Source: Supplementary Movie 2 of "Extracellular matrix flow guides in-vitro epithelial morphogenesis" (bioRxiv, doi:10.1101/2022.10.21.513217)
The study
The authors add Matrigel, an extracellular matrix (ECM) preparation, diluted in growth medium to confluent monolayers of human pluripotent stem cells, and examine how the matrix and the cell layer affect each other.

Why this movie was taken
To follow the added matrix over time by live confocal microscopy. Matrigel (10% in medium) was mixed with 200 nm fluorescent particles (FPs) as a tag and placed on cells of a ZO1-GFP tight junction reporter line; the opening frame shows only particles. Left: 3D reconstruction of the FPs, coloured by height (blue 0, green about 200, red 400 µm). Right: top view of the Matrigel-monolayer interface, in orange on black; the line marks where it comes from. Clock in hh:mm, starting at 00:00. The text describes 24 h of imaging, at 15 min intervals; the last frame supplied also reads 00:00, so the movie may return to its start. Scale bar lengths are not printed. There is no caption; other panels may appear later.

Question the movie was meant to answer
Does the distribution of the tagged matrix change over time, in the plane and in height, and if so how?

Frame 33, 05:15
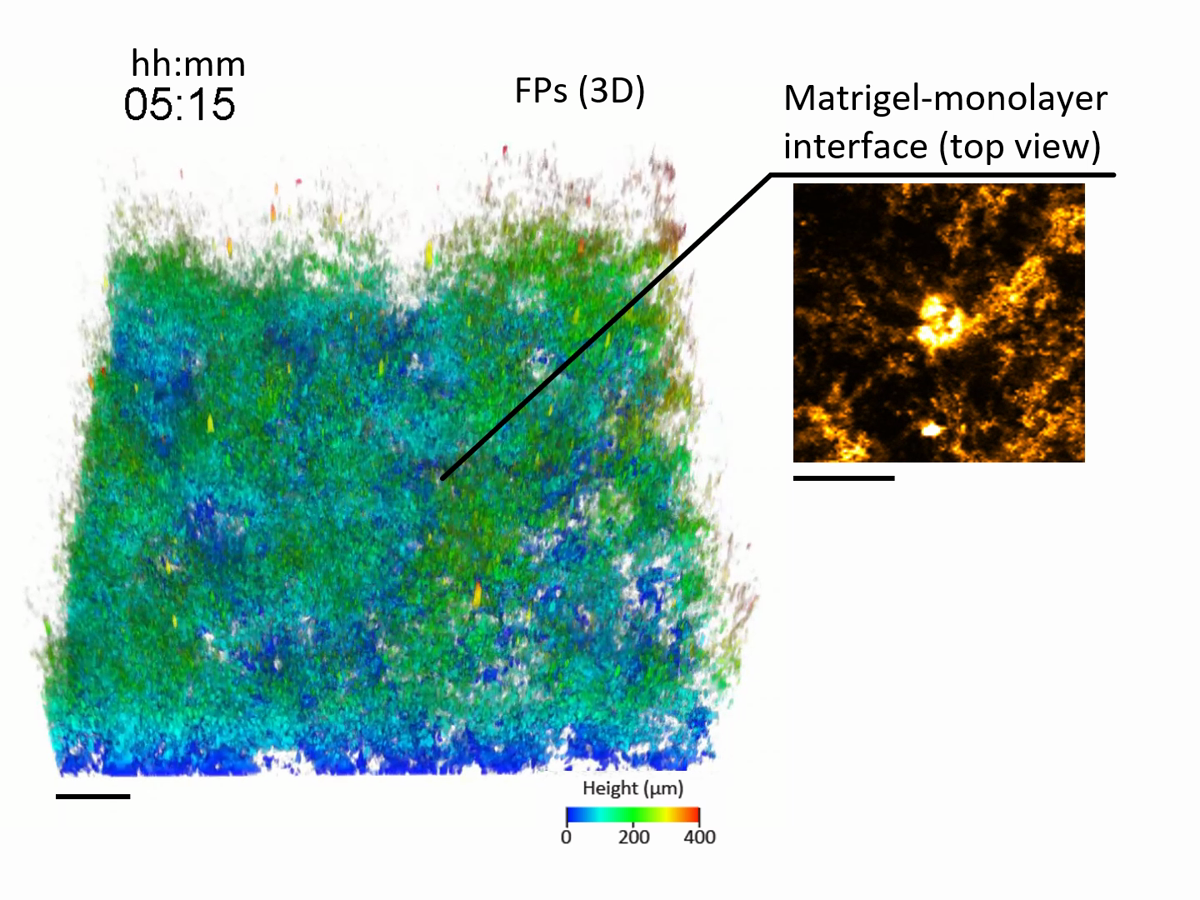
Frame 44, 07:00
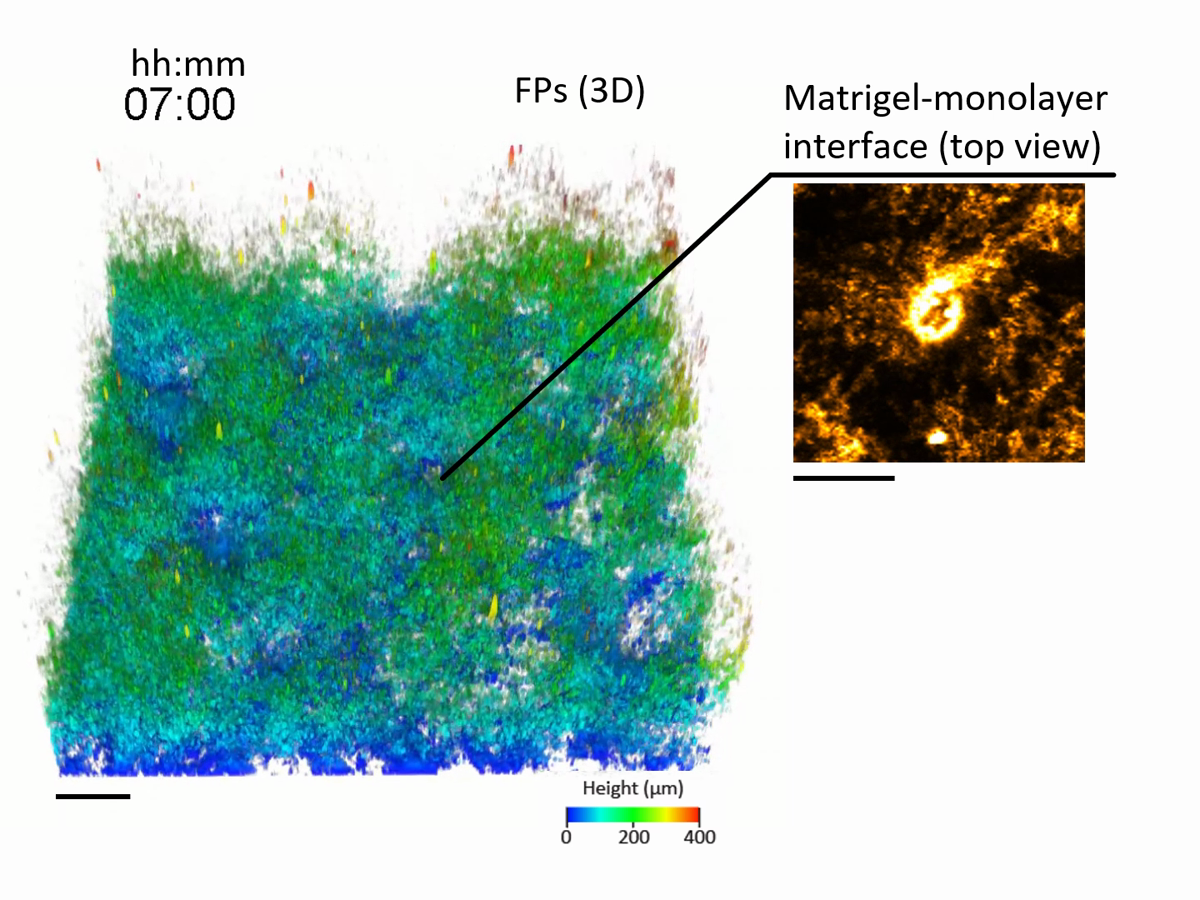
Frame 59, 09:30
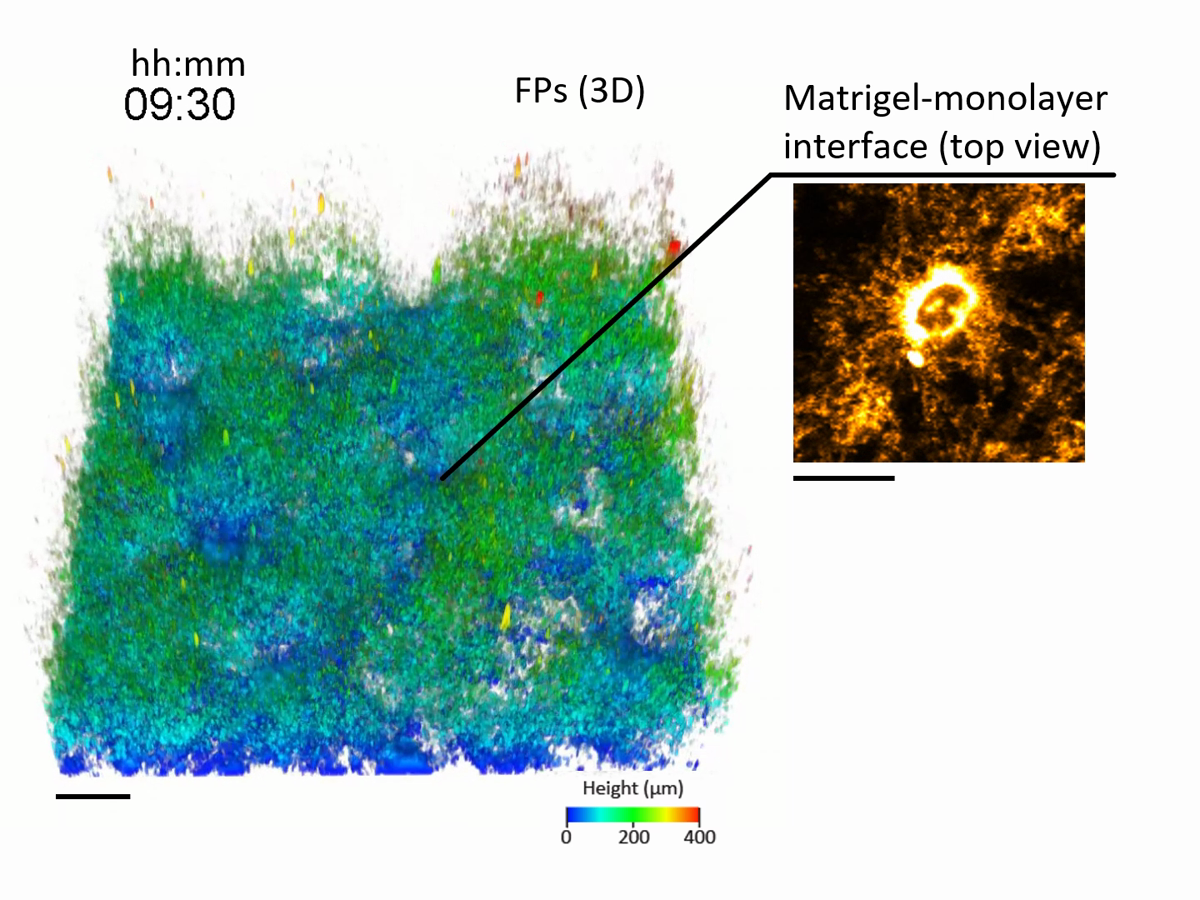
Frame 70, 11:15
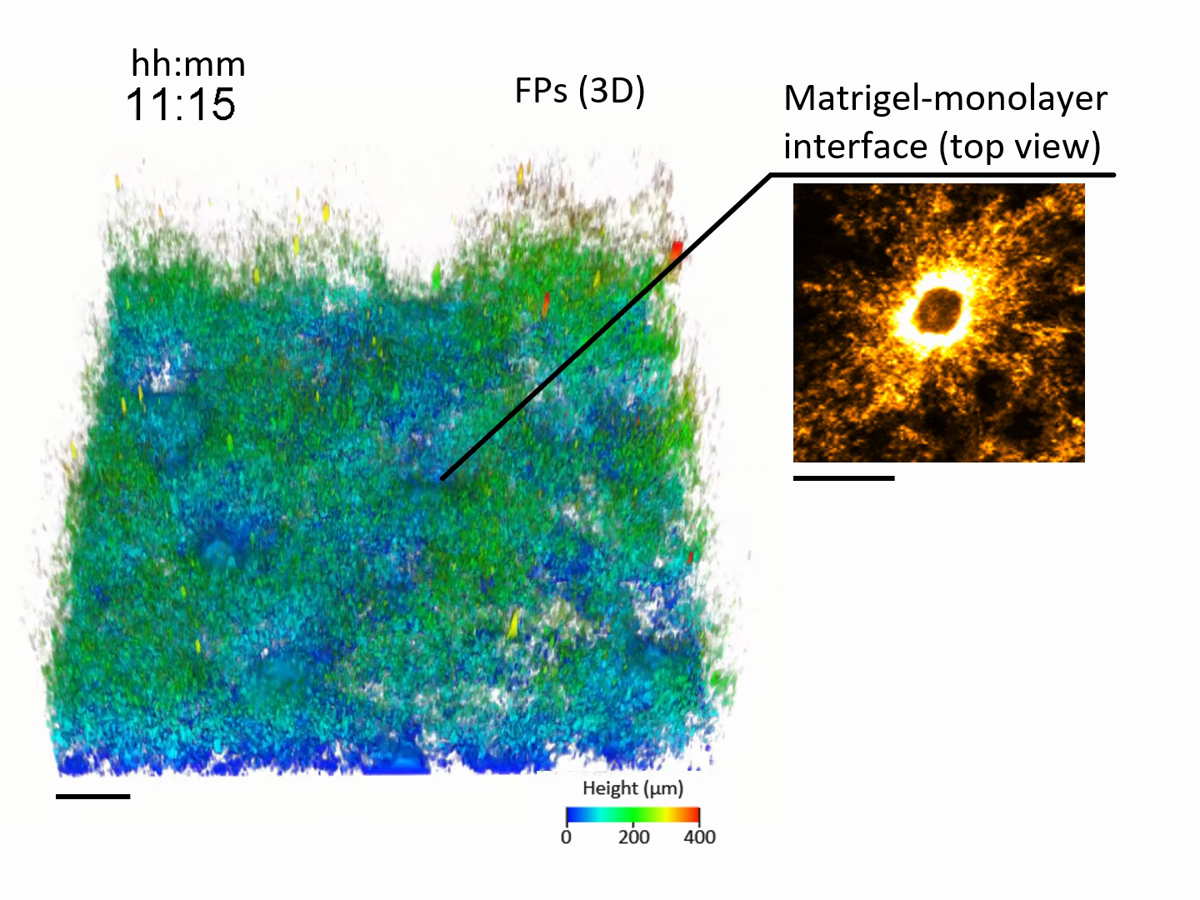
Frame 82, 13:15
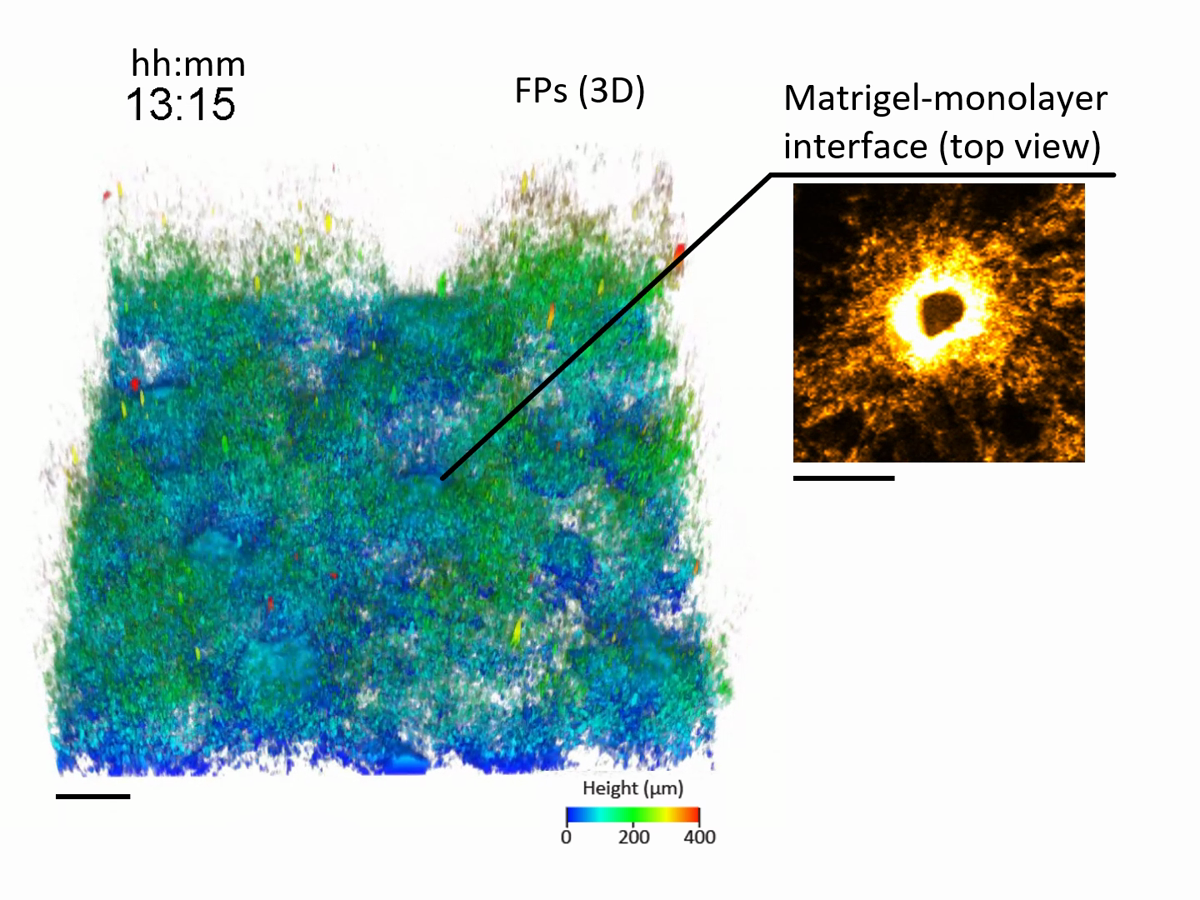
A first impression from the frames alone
The bright aggregate travels to the ring several times faster than the average matrix, through a lane with little visible matrix. The aggregate barely moves for about 8 h. It then covers most of its distance to the ring between about 08:15 and 09:30. By eye from the sheets this is roughly 20% of the field width per hour, against about 5-6% for the field average in the notes. A matrix patch at a similar distance on one side moves much less in the same time, and the lane in front of the aggregate is dark. A uniform inward flow would carry neighbours together. The aggregate may therefore be hauled by a discrete strand, by matrix that carries no particles, or by the cell surface. A sudden release from an anchor would also fit the long wait and rapid start.

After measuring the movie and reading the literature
A matrix clump rides a brief fast stream
In one movie, one bright clump of added matrix sat almost still for about eight hours and was then swept to a forming cell dome in about an hour and a quarter, roughly four times faster than typical matrix, while thin matrix ahead of it and to one side also streamed inward.

Cause is untested: this crop has no cell marker, no raw depth and no cut experiment, and there is one event.

Confluent human pluripotent stem cells gather added Matrigel into rings around forming domes. In the interface view one bright particle clump starts below the future ring. The first reader saw it wait and then shoot inward through an almost empty lane, and suggested a strand, unlabelled matrix, the cell surface, or release from an anchor.

The run is real (1 of 1 aggregate). Across 96 distinct images it wanders within about 20 px for 8 h, then moves 10, 17, 14, 18 and 20 px per 15 min up to 09:30 and joins the ring. A second tracker agrees. Matrix in the field moves inward at a median of 4.2 px per step at 8-10 h, so the clump is about four times faster. A patch 65 px to its left moves 3-8 px and matrix to its right hardly moves, so this is not drift.

The empty lane is largely a display effect. With contrast raised, dim matrix lies ahead of the clump and lengthens toward the ring. With the clump masked, matrix 20 px to its left moves 11-19 px per step from 08:15 to 09:00. In the clump's sector, matrix nearer the ring sped up from 07:15 to 08:00, before the clump ran. Release from an anchor alone is therefore unlikely.

Some measurements go against simple carriage. After 09:00 the windows ahead do not follow the clump, and at its starting radius other sector matrix never exceeded 7.6 px per step. Matching is imperfect: 31 of 708 unrelated windows passed. A contracting strand, or direct grip by cells, fits these gaps; radial Matrigel bundles appear in the paper's electron micrographs. I favour a narrow temporary stream at 0.55, with a strand at 0.28.

I first read the onset as spreading outward. A test of 12 sectors did not bear that out: 3 of 12 had the outermost matrix last, the inner zones rose nearly together, and 9 of 12 were incomplete or unordered. That claim is now 0.15.

The preprint already reports acceleration at 6-12 h, variable velocities and clusters moving straight to domes. Its averages and 6-hourly maps do not show this run. If the unlabelled bar is 100 um, as panel matching suggests, the clump peaks near 1.1-1.3 um/min; this scale is inferred. What remains new is one fast, narrow event in a flow already known to be patchy. Time-resolved PIV at 15 min over the 40 domes already recorded would show whether such bursts are common.

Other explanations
1) Contracting radial strand hauling the clump (0.28). For: narrow width, plume ahead, clump faster than sector matrix at its radius, radial Matrigel bundles in SEM, speed above plotted microvilli foci (mean about 0.24 um/min, max about 0.55, if the scale holds). Against: no cord resolved. Not separable from a stream here. 
2) Clump gripped by the cell surface and moving largely independently of the matrix (0.08). For: mismatch ahead after 09:00; single clusters in Fig. 2c cross cell after cell. Against: matrix to the left co-moves until 09:00. 
3) Sudden release from an anchor (0.05). For: wait and rapid start. Against: matrix nearer the ring sped up first; speed ramps and does not relax. Partial release plus stream is not excluded. 
4) Different plane or projection effect (0.03). Against: stable blob size. A texture jump near 06:00 suggests a plane change then, not during the run. 
5) Drift, duplicates, saturation (0.01). Against: right-hand matrix nearly still; duplicates removed; two trackers agree.

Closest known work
Nearest: source preprint 10.1101/2022.10.21.513217, opened as passages and nine figures. Same: cell-driven flow to domes, acceleration at 6-12 h, variable velocities, clusters moving straight to domes. Left as new: one stall-then-run at about 4x the local median, in a narrow sector. Second: PMC3382645 (opened, passages), smooth muscle cells haul collagen over 300 um in 8-12 h, displacement falling with distance; differs in matrix, cells and absence of an epithelial surface; no sector burst in the passages read. Not opened, search text only: PMC6478854, fibroblast deformation fields in collagen; PMC6327038, cell-driven fibre reorganisation. No peer-reviewed version of the preprint was returned.

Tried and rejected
Outward-travelling onset, my own first reading from a check (bins of 2-15 windows): withdrawn after the 12-sector test. Empty lane: rejected. Duplicate-frame speed inflation and panel drift: rejected. Speed unique to the clump: doubtful, since other sectors gave runs of neighbouring windows at 13-22 px/step at 07:30-10:15, but isolated values include false matches; speeds after 22 h are unreliable (100 tangential against 255 inward jumps at 20-24 h). One bin read -20.1 px at 08:30 (n=3), treated as a mismatch. First local matching was poor near the ring. Movie 3 speed not measured (bar not detected).

